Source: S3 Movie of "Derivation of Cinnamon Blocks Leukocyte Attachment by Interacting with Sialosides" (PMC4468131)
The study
The authors test whether IND02, a pentameric type A procyanidin from cinnamon bark extract, affects how human leukocytes interact with endothelial cells and with selectins, adhesion proteins that bind sialic acid-bearing sugars.

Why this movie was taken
It is the IND02-treated condition of a flow-chamber assay. Human umbilical vein endothelial cells (HUVECs) were grown to confluence on the slide and activated with TNF-α (10 ng/ml, 16–18 h). Human THP-1 monocytic cells were preincubated with IND02 (200 μg/mL, 30 min, 37°C), then perfused over them at 0.5 dynes/cm². Companion movies show PBS-treated THP-1 cells on HUVECs without (S1) and with (S2) TNF-α. Single greyscale panel, apparently phase contrast; no fluorescent marker is mentioned. The methods give one image every 10 s and counting after 20 min of perfusion; about 121 distinct frames would fit this, but the movie's timing is not stated. No clock or scale bar is visible; flow direction is not given.

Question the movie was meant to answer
How do IND02-pretreated THP-1 cells behave over activated HUVECs under flow, and how many attach over time?

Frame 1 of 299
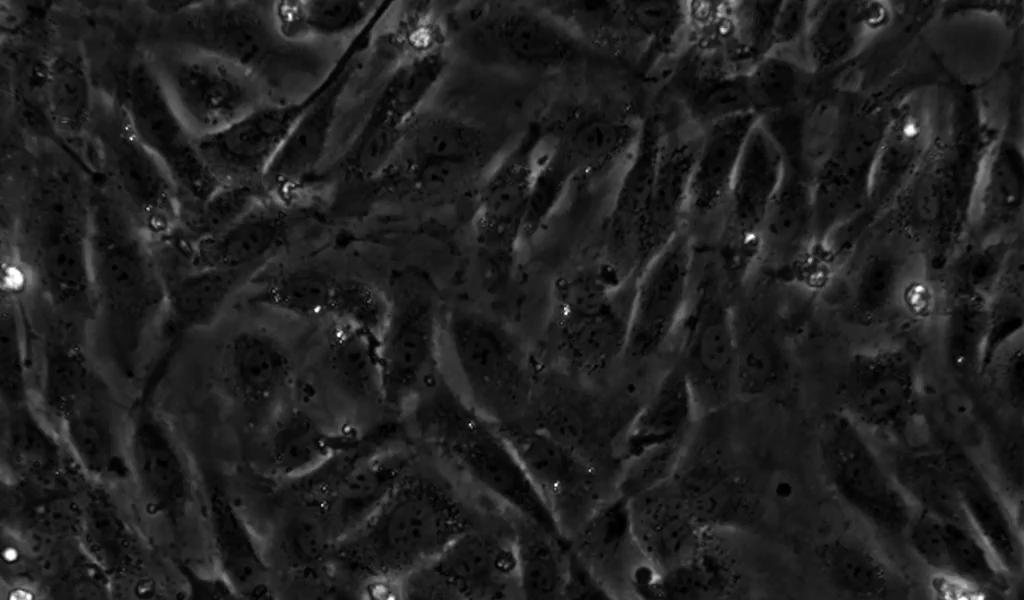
The endothelial monolayer is in place and carries few candidate monocytes. HUVECs cover the slide as flat, closely packed cells, many of them elongated, with nuclei, dark nucleoli and perinuclear granules visible in phase contrast. The stretched shapes fit TNF-α activation, which in other work remodels endothelial actin and junctions, though this frame cannot show which adhesion proteins are on the surface.

In other studies, TNF-α makes endothelium display E-selectin, VCAM-1 and ICAM-1. E-selectin peaks within hours and usually declines by 16–18 h, while the other two persist. Flowing monocytes are first caught by fast, reversible selectin bonds to sialylated, fucosylated sugars on carriers such as PSGL-1. They roll, and then integrins such as VLA-4 and LFA-1 hold them firmly. The low shear here, 0.5 dynes/cm², gives those bonds time to form.

The test is whether THP-1 cells exposed to IND02 can still complete these steps. Pretreating the monocytes points first to their surface, although carried-over compound could also reach the endothelium.

The scattered round, refractile bodies may be early-arriving THP-1 cells, or rounded, dying HUVECs and fragments. One frame cannot separate these or show rolling, so they are the baseline against which to count new attachment.

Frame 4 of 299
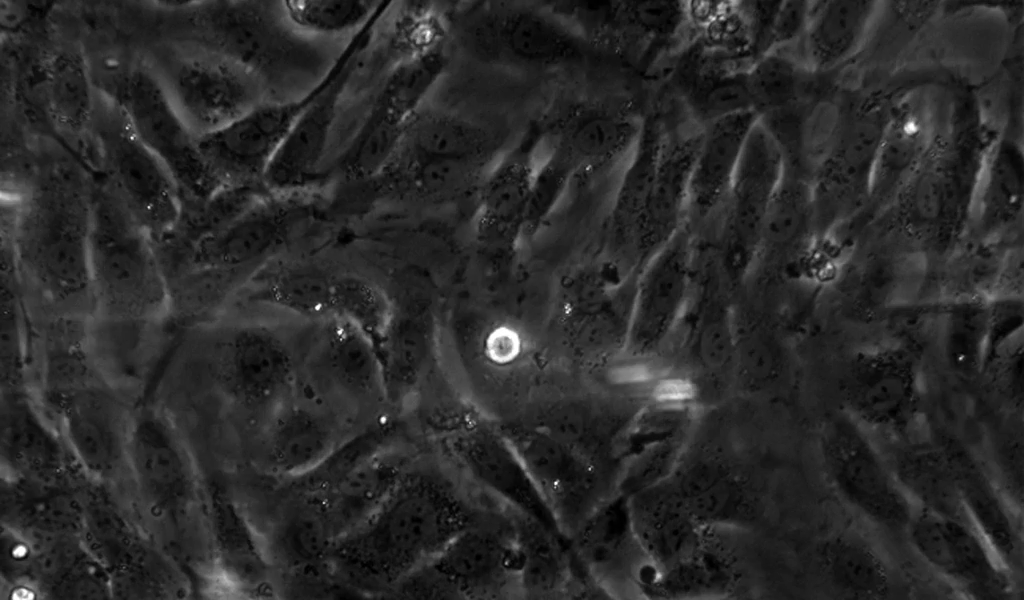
THP-1 cells are now being perfused over the monolayer, and at least one has been slowed enough to suggest capture. Most pass as streaks along a single axis, which marks the line of flow but not its direction. They move about one to several cell lengths during an exposure, so adhesive bonds are not holding them. By the current frame, one round cell with a crisp, bright rim lies over the central HUVECs, where none was present before. A freely drifting cell should blur, so reversible selectin or integrin bonds probably brake it. It has not spread, and one frame cannot distinguish rolling from firm arrest. If it is held, IND02 has not abolished every contact.

Several of the baseline refractile bodies have gone, including one over the endothelium to the right, probably washed off as flow arrived. They were weakly attached cells or debris, so the starting count should not include them. The HUVECs themselves remain in place.

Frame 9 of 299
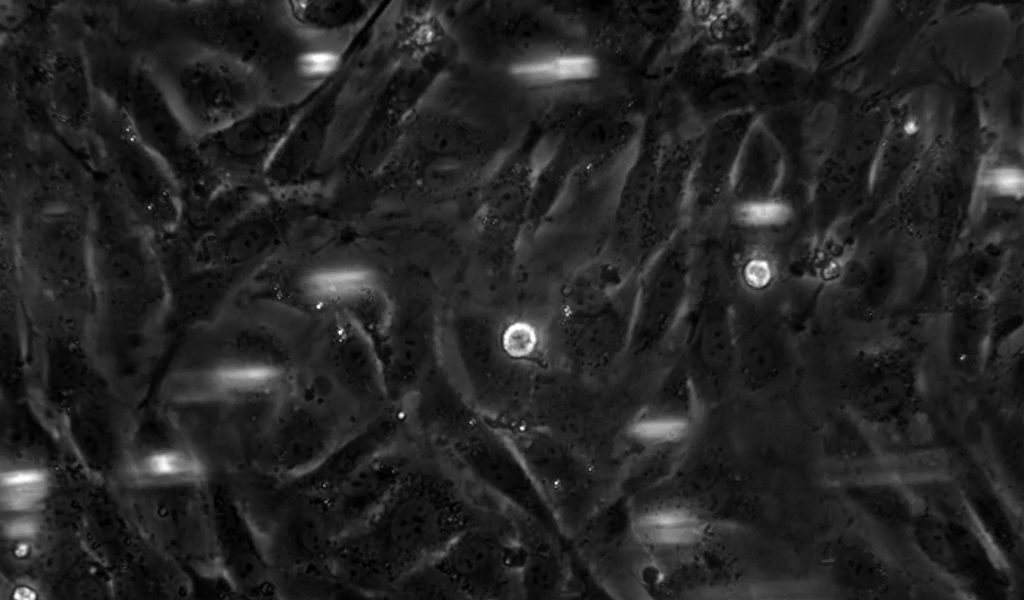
More monocytes are reaching the endothelium, and a few are interacting with it while most are carried past. The round cell over the central HUVECs has stayed in contact but has shifted by about half its diameter, close to the streak axis, with most of that movement early in the interval. Free cells travel farther within a single exposure, so this one is probably held by bonds that break and re-form, allowing slow rolling or creeping before any firm arrest. It remains round and unspread. Selectins or VCAM-1 binding VLA-4 could provide such tethers, but the image cannot tell which.

A second sharp, round cell has appeared over the HUVECs to its right. It is a new candidate for capture, though its persistence is untested.

About ten streaking cells are now visible, compared with only a few before. This probably reflects greater delivery, so more contacts need not mean stronger adhesion. Streak length and angle also vary, suggesting that flow is not yet steady.

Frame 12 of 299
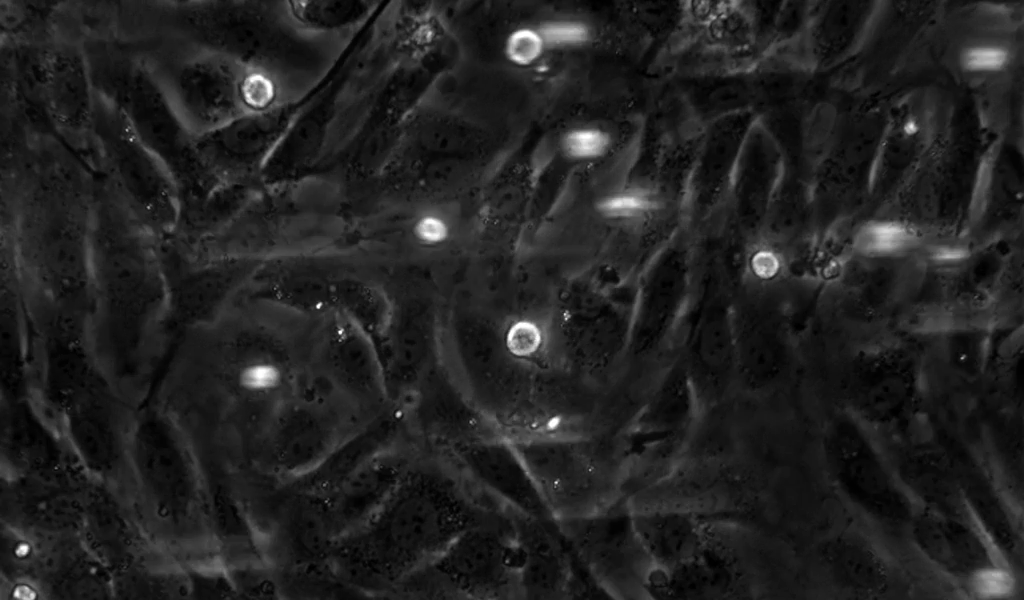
Two monocytes now appear to be held by the activated endothelium, and other cells are slowing beside them. The central THP-1 cell has moved only about an eighth of its diameter, less than over the previous interval, so its bonds are probably moving toward firm arrest. In other work, that step depends on integrins such as VLA-4 binding VCAM-1. The cell is still round, and the small dark process at its edge stayed put as the cell shifted, so it may belong to the HUVEC below.

The second candidate has probably persisted too, although it moved about a third of a diameter obliquely to the flow axis. Pivoting on a tether or a brief crawl could explain this, as could replacement by another cell.

Two more sharp, round cells have appeared over the upper HUVECs, and a third is only slightly blurred. They may be newly captured or briefly slowed. Several passing cells leave shorter streaks, so slower flow could also contribute. IND02 pretreatment has evidently not blocked all contact.

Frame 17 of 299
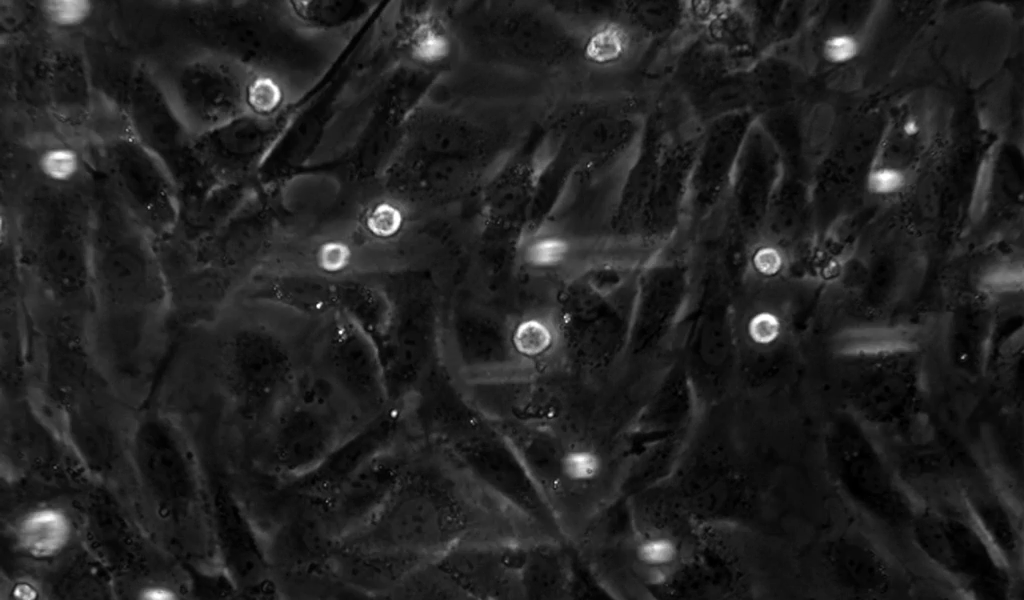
Three monocytes are now holding on to the endothelium, but their grip still lets some of them slip. The upper-left THP-1 cell, only a candidate before, has kept its place after a small early shift, and the right-hand cell has barely moved, so both are probably bound. The central cell crept about another quarter of its diameter along the flow axis. That weakens my earlier reading that it was nearing firm arrest; slow turnover of tethers fits better. It has moved away from the fixed dark process, which supports that process belonging to the HUVEC below.

Other contacts look brief: the sharp cell over the upper HUVECs has gone, probably released, while several new sharp, round cells have appeared, including one just below the right-hand cell. Many passing cells leave only short blurs, so slower flow may be favouring contact. No held cell has clearly spread, and without the controls IND02's effect cannot be judged.

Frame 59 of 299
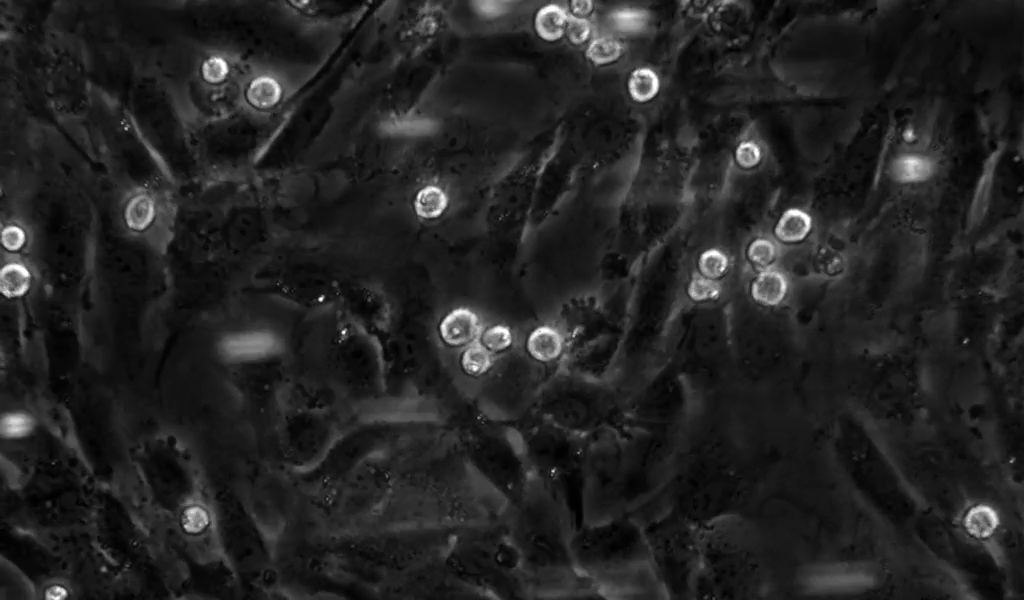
The activated endothelium is now accumulating monocytes, and many have moved from slipping to stable arrest. About 23 THP-1 cells are attached, against three that were clearly holding before, although few streaking cells remain. Most held their positions through a late surge of passing cells, so they are bound rather than just caught in slow flow. The central cell crept about two-fifths of a diameter, mostly early and in the same direction as before, then nearly stopped. Integrin bonds, such as VLA-4 with VCAM-1, would explain this.

Capture is selective: most of the surge washed past, while only a few cells stayed. Several newcomers settled singly beside the central, upper and right-hand cells. Bound monocytes may be catching others, possibly through PSGL-1–L-selectin bonds, or those HUVECs may be more adhesive.

One cell on the left changed from round to oval with a weaker bright rim, probably starting to flatten or polarise. The endothelium is changing too: the HUVEC next to the central monocyte is developing a dark, knobbly margin, probably beginning to contract. IND02 pretreatment therefore still permits firm attachment; whether it reduces the number requires the controls.

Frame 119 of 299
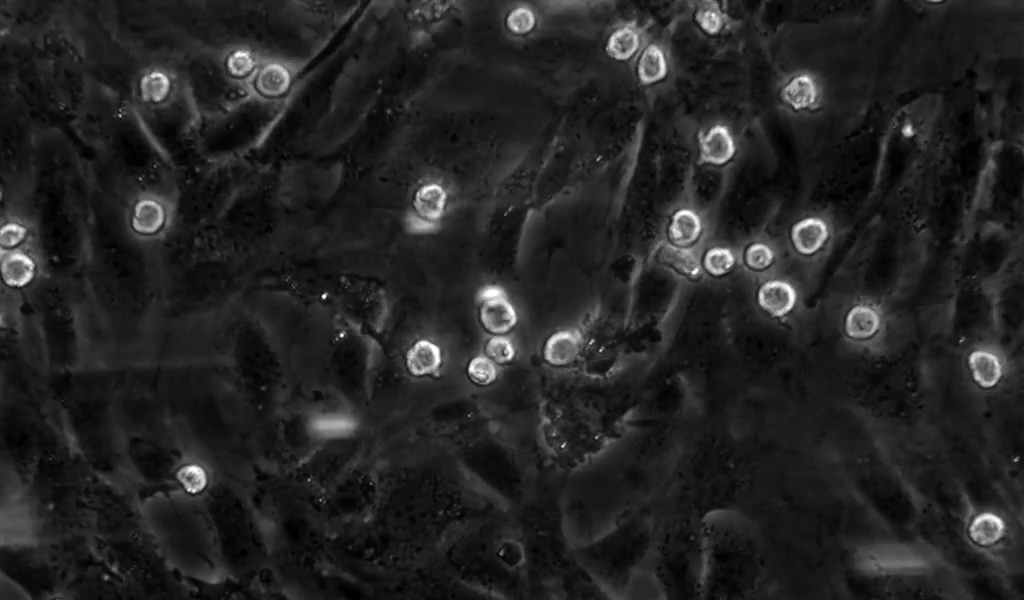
The attached population is now turning over as well as growing. About 28 THP-1 cells are bound, against about 23 before; the number had climbed to roughly 30. Four dense surges of cells passed at regular intervals, about six images apart (near one a minute if images are 10 s apart), which points to pulsed delivery by the perfusion system. Only after the fourth, the densest, were several cells missing: one of the upper-right pair, probably one from the central cluster, and a left-hand cell that had landed just one surge earlier. Passing cells did not blur more in surges than between them, so collisions or a brief flow change probably broke young, weak bonds.

Across that surge about two-thirds of the survivors shifted the same way along the streak axis, typically by an eighth of a diameter, while the endothelium stayed put. The central cell had been creeping the same way, so this is probably downstream slip on stretched or rebinding tethers.

In the right-hand cluster, one cell has lost its bright rim and become flat and irregular, probably spreading. The left-hand oval cell is round again, which weakens my earlier reading of flattening.

Two HUVECs, beside and below the central cluster, have contracted into dark, knobbly, granular masses, so the monolayer itself is remodelling or being damaged.

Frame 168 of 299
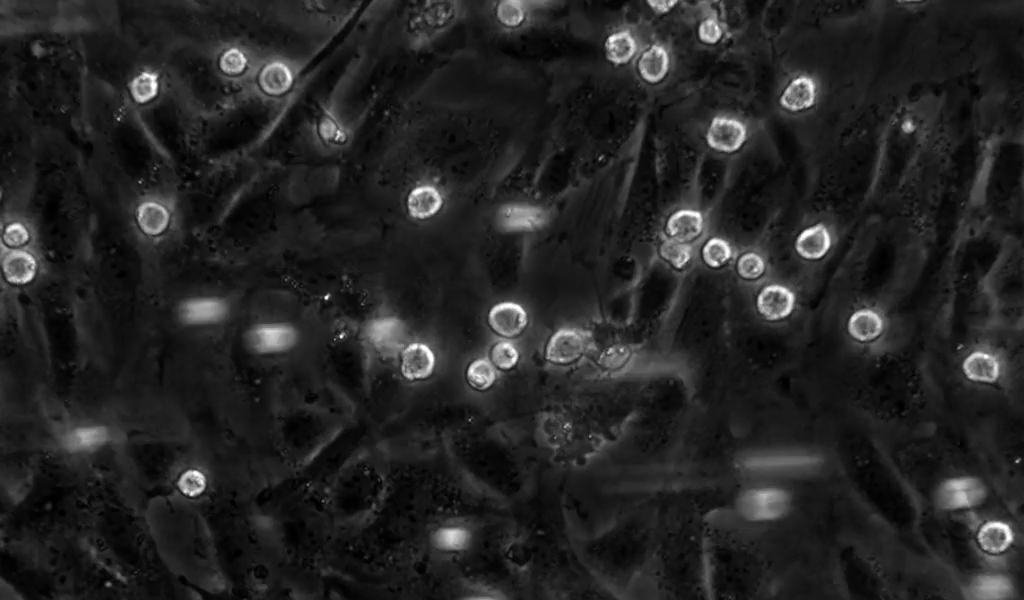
The attached population has nearly plateaued. About 30 THP-1 cells are bound, against about 28 before, and most are the same individuals. The regular surges continued and removed no clearly bound cell. Probably the weak binders had already gone and the survivors' integrin bonds had matured, but even the strongest of these surges carried only about half as many cells as the one that stripped cells earlier, so it was a milder test. Newcomers fared worse: sharp cells beside the left-hand and upper groups, and later the central cluster, were soon gone. Bound neighbours may slow passing cells, but that rarely leads to arrest.

Bound cells shifted by up to about a third of a diameter in differing directions, so local crawling or pivoting now fits better than drag alone.

The flat cell in the right-hand cluster has become rounder and brighter-rimmed, so its spreading was reversible. A small, lobed body landed from the flow at an upper-left HUVEC edge and stayed; it may be a deformed monocyte or a damaged cell.

Beside the central cluster a low-contrast disc has emerged within the dark, contracted HUVEC, around that cell's bright granules. No round, bright-rimmed monocyte was seen to land there, so the disc is more likely part of that rounding HUVEC than a spreading monocyte, although a monocyte already beneath it cannot be excluded.

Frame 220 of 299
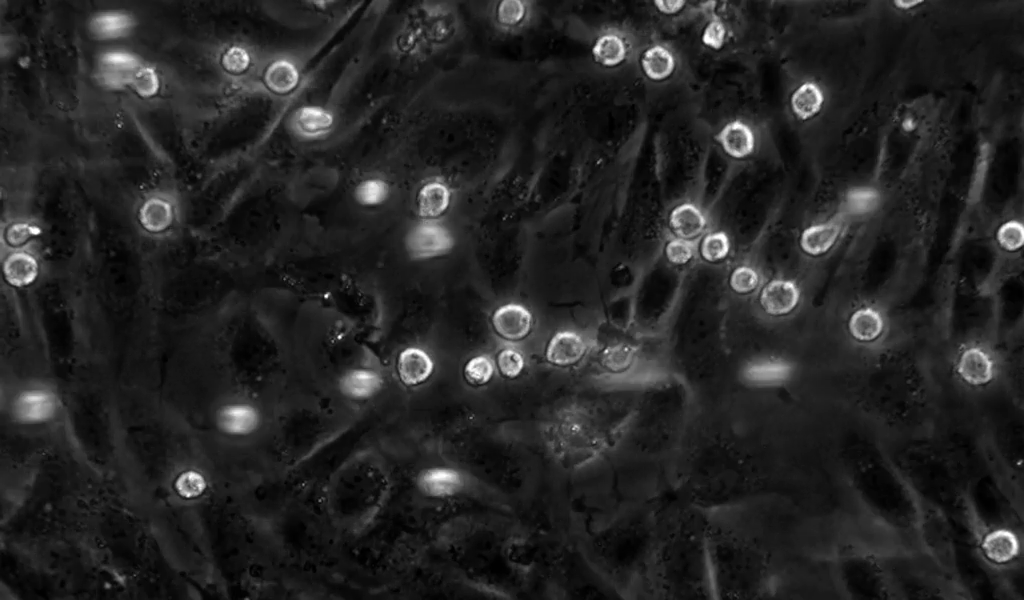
The adherent population is now limited by new capture rather than by loss. All of the roughly 30 clearly bound THP-1 cells seem to have kept their places through three more of the regular surges, the last of them dense. This supports strong multivalent anchorage, probably through integrins. Over this same stretch, only one clear recruit joined, at the far right edge. A sharp, round cell appeared slightly to its left one image beforehand, so the recruit may have rolled about two diameters before arresting, although they could be different cells. Other contacts were brief: sharp cells beside the left-hand and central groups were gone by the next image. Most passing cells still fail to stop, perhaps because few of them bind or few adhesive sites remain.

The bound cells remain active. A small cell in the right-hand cluster shifted about half a diameter, a neighbour is drawn into a teardrop, and the upper-central cell briefly had an irregular edge before becoming oval, probably through crawling or cortical remodelling. The disc beside the central cluster persists with a clearer outline against the remains of the contracted HUVEC; it fits a rounding endothelial cell, so it is not evidence of transmigration. IND02-treated cells can hold firmly once arrested; any effect on capture frequency still needs the controls.

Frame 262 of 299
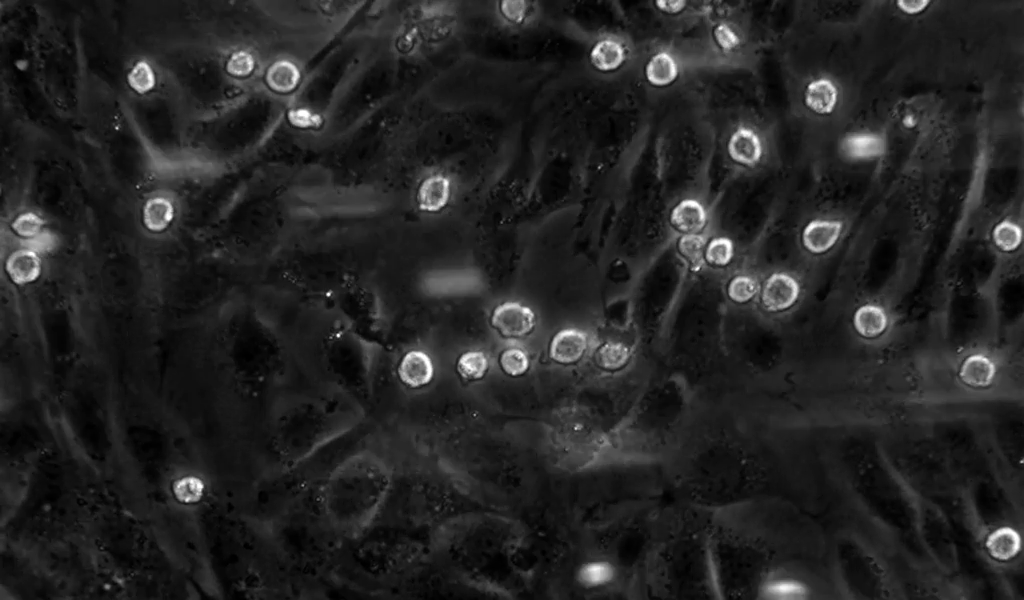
Firm arrest is now keeping the adherent population almost constant, while new capture stays rare. All of the roughly 30 bound THP-1 cells remain, and three more regular surges removed none, although the first was almost as dense as those before the early losses. That is the better evidence that the surviving bonds are strong. Two contacts failed to mature. A sharp, round cell joined the central cluster just after the first surge, held still for three images (about 20–30 s at the assumed rate), then left. Another appeared beside the upper-right group and was soon gone. Touching bound neighbours was therefore not enough for arrest, probably because too few bonds formed before drag broke them.

The bound cells are still adjusting their grip. Some in the upper-right group shifted by up to about half a diameter, others less and in differing directions, which fits local crawling or pivoting. A small cell in the right-hand cluster has lost rim contrast and put out a short, pointed tail, perhaps flattening or pulling against its neighbours.

The disc beside the central cluster now has a clear round rim, as a rounded-up HUVEC would. The small, lobed body at the upper-left HUVEC edge held through the surges; it could be a polarising monocyte or a damaged cell. IND02-pretreated cells thus hold on, without clear progress beyond arrest.

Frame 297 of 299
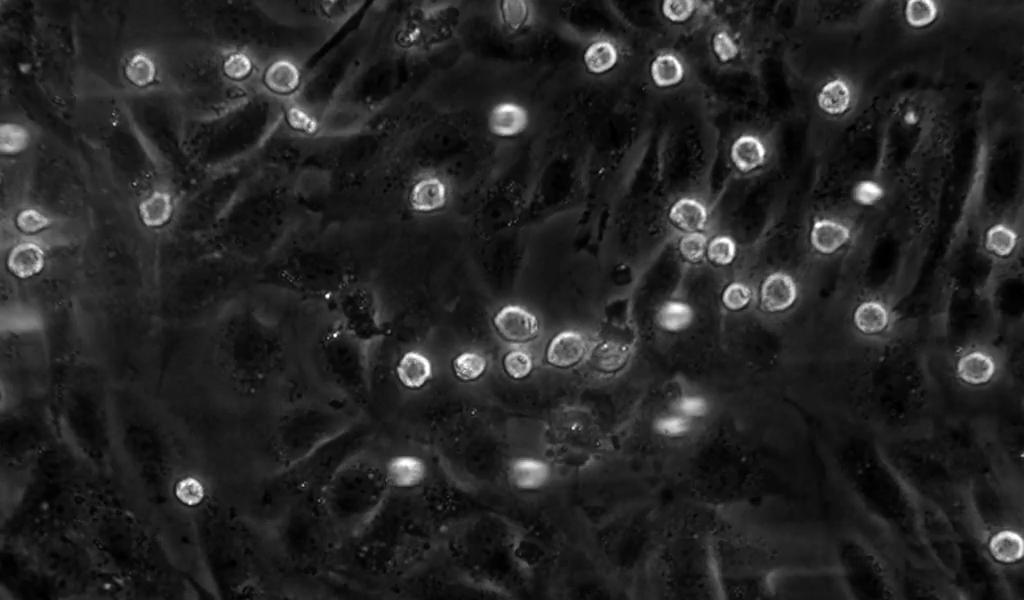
The adherent population ends the movie on a plateau of firm arrest. All of the roughly 30 bound THP-1 cells survived two more regular surges and none was clearly added; cells drifting close to the central cluster moved on without stopping.

The disc beside the central cluster has lost its rim and become flat and faintly striated, a change that came between the two surges and lasted through the second. This is real flattening, but the disc emerged from a contracted HUVEC rather than from a cell seen to land, so it more probably shows that endothelial cell respreading or degenerating than a monocyte spreading; only cell-specific markers could tell. A cell at the upper edge, bright-rimmed earlier, has dimmed and is the better, still uncertain, candidate for a spreading monocyte. Others grew pointed or angular edges, which fits actin-driven probing or drag.

Below the central cluster, the granular HUVEC that contracted early remains knobbly and has not recovered. Local endothelial damage or contraction therefore accompanies the assay, and the movie does not show its cause.

IND02-pretreated THP-1 cells can therefore arrest firmly; whether fewer do so than normal depends on the PBS control with TNF-α.

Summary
TNF-α-activated HUVECs display adhesion proteins that, in other work, catch flowing monocytes through selectins and hold them through integrins; THP-1 cells can arrest on VCAM-1 through α4β1 (PMC3656870). Here, most IND02-pretreated THP-1 cells streaked past, but a minority made contact, crept and then arrested. One cell was slowed by frame 4 and about three were clearly held by frame 17. Attachment was fastest between frames 17 and 59, when the count reached about 23; it neared 30 just after frame 100, dipped to about 28 by frame 119 and was back near 30 by frame 168.

Cells arrived in regular surges, one every six images. A dense surge just before frame 119 removed several cells, some newly landed. Later surges, some almost as dense, removed no clearly bound ones, so the surviving bonds had probably strengthened. Recruitment was then rare, and the movie ends at about 30–33 depending on ambiguous bodies. The file holds 121 distinct images, as expected for 20 min at one per 10 s, so each frame is about 4 s, the surges came about once a minute, and the count first neared its plateau at about 7 min.

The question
The movie answers this partly. IND02-pretreated THP-1 cells can still be captured by activated endothelium and hold firmly, first by creeping (frames 4–17), then by stable arrest (frames 59–297). Continuous rolling is not resolved, because images about 10 s apart cannot follow fast cells.

The companion movies give a first comparison. On resting HUVECs (S1), cells pass but no clear monocyte arrest lasts. With TNF-α and PBS (S2), about 14 cells are attached at frame 59, 19 at frame 119, 27 at frame 168 and 40–45 at the end, still rising. The IND02 field thus starts faster but stops near 30, about a third below the PBS field at the end. That fits fewer late captures rather than weaker holding, but it is one field per condition. Average numbers of passing cells were similar, yet the regular surges were distinct only in the IND02 movie, and the scale is unlabelled. Replicate fields with matched delivery are needed; the molecule involved is not shown.

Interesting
1. Bound monocytes favour certain HUVECs. At frame 297 only about two lie in the lower third of the field, although cells pass there (frames 220, 297), and many others sit in groups. Patchy VCAM-1 or E-selectin, or capture by bound neighbours, could explain this; uneven delivery could too. A neighbour is not sufficient: a cell held in the central cluster for only three images (frames 228–233). Stain the endothelium after perfusion and repeat with PSGL-1 or L-selectin blocked.

2. Arrested cells move without letting go. The cell in the kymograph lands near frame 99 and is the same cell at frame 297, having moved about one diameter along the streak axis, mostly after frame 190. Neighbours shift in differing directions, suggesting crawling, with moderate confidence. Track cells with integrins or actin inhibited.

3. Two HUVECs beside and below the central cluster contract into dark, knobbly masses from about frames 57–94, and a disc emerges within one by frames 153–168 and later flattens. No monocyte was seen to land there, so it is probably endothelial, with moderate confidence. The cause is unknown. In other work the IND02 pentamer was toxic to a reporter cell line at 100 µg/ml (PMC5082894), so carried-over compound is one possibility, alongside handling or TNF-α. Junction, viability and monocyte markers would separate these.

